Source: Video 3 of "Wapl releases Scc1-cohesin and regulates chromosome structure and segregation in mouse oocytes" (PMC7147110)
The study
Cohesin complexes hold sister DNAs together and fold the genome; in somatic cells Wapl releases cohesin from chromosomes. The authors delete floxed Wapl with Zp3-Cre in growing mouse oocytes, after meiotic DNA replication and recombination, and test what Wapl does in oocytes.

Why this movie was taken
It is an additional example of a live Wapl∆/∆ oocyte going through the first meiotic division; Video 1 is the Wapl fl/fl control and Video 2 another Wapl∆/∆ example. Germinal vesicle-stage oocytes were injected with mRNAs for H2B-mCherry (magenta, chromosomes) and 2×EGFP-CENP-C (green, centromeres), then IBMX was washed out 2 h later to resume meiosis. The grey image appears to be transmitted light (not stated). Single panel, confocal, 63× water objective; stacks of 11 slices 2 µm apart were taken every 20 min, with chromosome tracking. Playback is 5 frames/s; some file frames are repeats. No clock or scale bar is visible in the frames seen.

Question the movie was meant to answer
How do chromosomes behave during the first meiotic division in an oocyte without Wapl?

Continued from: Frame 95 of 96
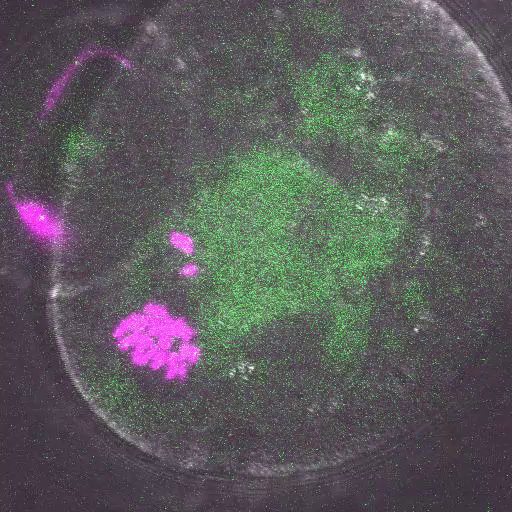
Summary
Times assume that each 20-min time point fills two file frames, and are counted from the first frame.

A meiosis I oocyte must hold homologues together until they biorient, then cut arm cohesin while sparing centromeric cohesin. This oocyte began with prophase chromatin and had condensed it by about 1 h (frame 7). Its chromosomes individualised and spread into a prometaphase belt by 4 h (frame 25), inside a round zone free of cytoplasmic EGFP haze that is probably the spindle, then moved inward between about 5 and 7 h. Some bodies carried EGFP-CENP-C at opposite ends, and one ring-shaped bivalent persisted, suggesting homologues were still linked.

Homologues came apart by 8.0 h (frame 49), probably through separase, with the chromosomes still near the oocyte's centre in this view. Chromatin trailed between the sets, and a thin strand seen at 8.7 h was gone by 9 h. One set entered a polar body roughly 0.6 times the oocyte's width, whose sealing was never proven. The retained chromosomes stayed condensed and individualised again by about 10.3 h. They repeatedly regrouped until 15.7 h, without a stable plate or anaphase II, while a few stayed outside.

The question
The movie answers partly. Without Wapl, this oocyte condensed its chromosomes, largely kept homologues linked, and separated them into two sets (frames 13–55). Wapl is therefore not strictly needed for anaphase I or polar body formation.

Segregation looked disorderly. Chromosomes were strung between the sets at frame 51, a strand crossed the neck at frame 53, and a small body lagged at frame 55. The Wapl fl/fl control (Video 1) had an empty gap between its sets, a smaller polar body, and a tidy retained group within about 2 h. Another Wapl∆/∆ oocyte (Video 6) showed strands between its sets. This makes the trailing chromatin probably a consequence of Wapl loss. The persistent strays (frames 63–95) are less certain: a Wapl fl/fl Scc1 fl/fl control (Video 4) also had one for a time, though not at the end.

Overlap and unresolved centromeres prevent counting, so aneuploidy or early sister separation is not shown, and single example movies cannot give frequencies.

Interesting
1. Anaphase I came early and without a recognisable plate: about 7 h after condensation, against about 9 h in Video 1 and over 8 h in Video 2. Wapl depletion also hastened polar body extrusion and lowered BUB3 in pig oocytes, as reported for mouse (PMC8054420), so a weak spindle checkpoint is possible. Confidence is low: the control also lacked an edge-on plate until just before anaphase. Labelled spindles with Mad2 and securin reporters, in many control and Wapl∆/∆ oocytes, would test this.

2. Strays persisted for over 5 h. One deep stray swung toward the group and back (frames 71–83), and both deep ones lay at the border of a haze-poor zone, probably near one spindle pole. They may be single chromatids that lost centromeric cohesion, or dyads with faulty attachments. Counting centromeres after spindle flattening, with Rec8 and Sgo2 staining, would distinguish these.

3. The polar body's chromatin stretched into unequal, linked masses (frames 71–79), then a curved streak (frames 83–95). The control's polar body chromosomes also scatter into clumps, so scattering alone is not specific; the persistent link might be. Residual cohesin, entanglement or deterioration could explain it. Labelled microtubules, a death marker, and late TEV cleavage of engineered Rec8 or Scc1 could separate these, with controls compared.

